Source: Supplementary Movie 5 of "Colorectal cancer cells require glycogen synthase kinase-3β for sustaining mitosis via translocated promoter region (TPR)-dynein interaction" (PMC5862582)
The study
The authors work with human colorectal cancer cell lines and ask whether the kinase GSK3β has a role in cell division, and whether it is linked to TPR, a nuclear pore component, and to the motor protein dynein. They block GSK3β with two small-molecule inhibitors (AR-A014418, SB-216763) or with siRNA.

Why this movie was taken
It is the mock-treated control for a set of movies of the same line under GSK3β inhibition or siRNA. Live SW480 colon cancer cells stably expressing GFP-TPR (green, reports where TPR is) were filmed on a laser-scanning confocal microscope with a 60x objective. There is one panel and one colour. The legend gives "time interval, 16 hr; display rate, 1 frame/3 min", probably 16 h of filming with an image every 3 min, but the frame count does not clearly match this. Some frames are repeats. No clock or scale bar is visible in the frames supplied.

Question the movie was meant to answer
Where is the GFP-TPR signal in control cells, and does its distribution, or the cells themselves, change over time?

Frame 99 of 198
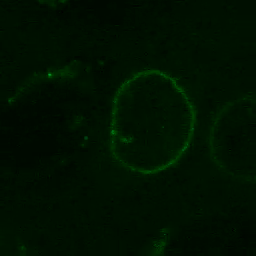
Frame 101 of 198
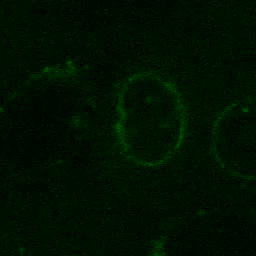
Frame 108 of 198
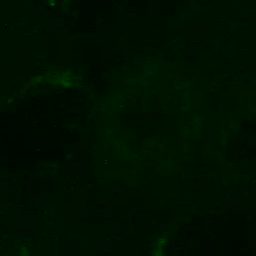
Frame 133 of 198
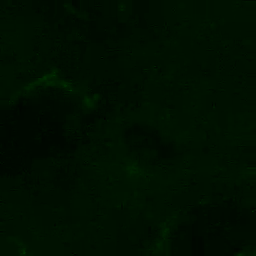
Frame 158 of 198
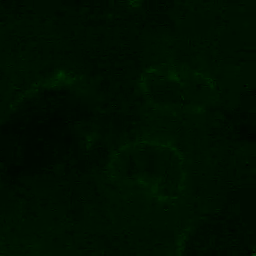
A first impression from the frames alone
One-sided bright spot where a spindle pole could lie, fading before the chromosomes separate. Frames: a diffuse spot is seen beside the dark band, for example at 130 and 133, and is weaker at 136. The notes place its loss before the band splits. No matching spot is seen on the other side. Established: some studies link TPR to Mad1, Mad2 and dynein, but human Tpr has also been reported undetectable on spindle microtubules and kinetochores. Inference: dynein could gather a small TPR pool at a pole, or perinuclear granules may collect there. The one-sidedness may reflect a tilted spindle. This bears directly on the study's TPR-dynein question.

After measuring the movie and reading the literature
Brief one-sided GFP-TPR spot beside metaphase chromosomes
In the only dividing control colon-cancer cell filmed (1 of 1), a faint blurred green patch appears on one side of the chromosomes and fades before they separate; nothing in the film marks a spindle pole, so whether it is TPR at a pole, clustered vesicles or uneven background cannot be told.

The tests that would decide this cannot be run on the film: a pole marker, a z-stack, an unlabelled cell and a second mitosis are all missing. What follows concerns 1 of 1 dividing cell.

GFP-TPR lines the nucleus, disperses when the envelope breaks down, and leaves the chromosomes as a dark mass by frame 110. From frame 126 to 137 a soft bright patch lies below the plate. In 12 of 12 of those frames the brightest point exceeds everything measured in the fourteen frames before, mostly 8-12 grey levels above the cell median against 4-6. Frames 126 and 128 are weak on their own, and compression makes neighbouring frames dependent. No equal patch lies on the opposite side. It moved down with the plate once, while neighbouring cells did not. So the observation stands.

Its timing also stands. The patch fades over 136-139 while the plate is still; the plate jumps only at 140. My earlier view that the jump explains the loss was wrong. A drift out of the plane just before the jump is still possible.

The pole interpretation is not established. Lying on the plate's normal is weak evidence, because the brightest cytoplasm already lay there in 113-117, before the patch. The patch is broad, spreads into a smear and ends 27-29 degrees off the normal. I favour a loose cluster of cytoplasmic material on one side of the spindle, at 40%. Endosomes gather at poles and disperse, though earlier in mitosis than here. Granules sit beside this nucleus before division, but none could be followed into the patch, and a measurement of pole-side signal in the daughters was negative in 11 of 11 sampled frames, though crude. Uneven background in a tilted cell (28%), a dynein-held TPR pool (25%) and compression (7%) remain.

The other three GFP-TPR movies show no recognisable metaphase in sampled frames, so neither repetition nor absence can be tested.

The paper claims TPR and dynein at centrosomes; in control mitotic lysate gamma-tubulin brings TPR down (Fig. 2F). Yet its metaphase stains show two GSK3beta dots and diffuse TPR with no evident dot (Fig. 4C, Supplementary Figs 7A and 8A). A review calls human Tpr undetectable on spindle microtubules and kinetochores. Live pole signal was reported by the same group for GFP-Nup58. What remains new is one transient, one-sided patch of unknown identity. It neither supports nor refutes the TPR-dynein idea, and its interest is low.

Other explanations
1. Uneven non-specific signal (soluble protein or dispersed TPR in the lower cytoplasm/half-spindle, cell tilted or thicker there): about 28%. For: the lower side already held the cell's brightest point, on the normal, before the patch (2-9 degrees, 113-117); Supplementary Fig. 7A shows diffuse TPR on both sides of the plate. Against: the 130-133 blob stands well above the former lower-side level (24.2 against 20.9 in the aligned mean). 2. A TPR pool at one pole, held by dynein: about 25%. For: location compatible, comovement, and TPR and dynein co-precipitate with gamma-tubulin in control mitotic HCT116 lysate (Fig. 2F). Against: broad and one-sided; in the paper's metaphase controls GSK3beta gives two dots while TPR shows no discrete dot (Fig. 4C, Supp. Figs 7A, 8A); gamma-tubulin dots in Fig. 2A/B are two and compact; a review states Tpr is undetectable on human spindle microtubules and kinetochores (poles not named). 3. Compression artefact: about 7%. For: first clear frame is a likely key frame. Against: the patch persists in later frames and moves with the plate but not with neighbours. One-sidedness could be a tilted spindle; untested.

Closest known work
Nearest: PMC5862582 (opened, the source): TPR claimed at centrosomes by fixed staining and gamma-tubulin co-precipitation; same line and reporter. What is left as new is only a transient one-sided live patch in one cell, with unknown identity. PMC6679547 (opened, passages): same group, GFP-Nup58 live at metaphase centrosomes; a different nucleoporin, with Tpr a negative control in its pull-down and midbody blots. PMC4695854 (opened, passages): review, human Tpr undetectable at spindle microtubules and kinetochores; fly and Aspergillus homologues near spindle microtubules. PMC6163544 (opened, passages): RAB5 endosomes cluster at poles, then disperse; same kind of pattern, different cargo, cells and earlier timing. PMC13104992 (search abstract only): worm TPR::GFP on a spindle-like structure. Nakano 2010, Tpr-dynein: seen only as a citation, not opened.

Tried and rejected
Frame repeats: only the title card, frames 2-66. Saturation: no. Stage drift: neighbours do not move with the patch. Noise alone: rejected for 127 and 129-137 taken together; frames 126 and 128 are weak singly. Codec alone: unlikely, not excluded. Position on the plate normal as evidence for a pole: rejected, the brightest point lay there before the patch too. My first account, loss caused by the plate jump: rejected as main cause. Daughter crescent on the pole side: seen by eye in the lower daughter, not supported by the shell measurement, 0 of 11 sampled frames in either daughter; the measurement had no positive control and a drifting centre, so it is weak. Automatic band finding failed in 119-120 and jumped to another dark area in 147-149. HCT116 GFP-centrin movies not opened: different line and marker.

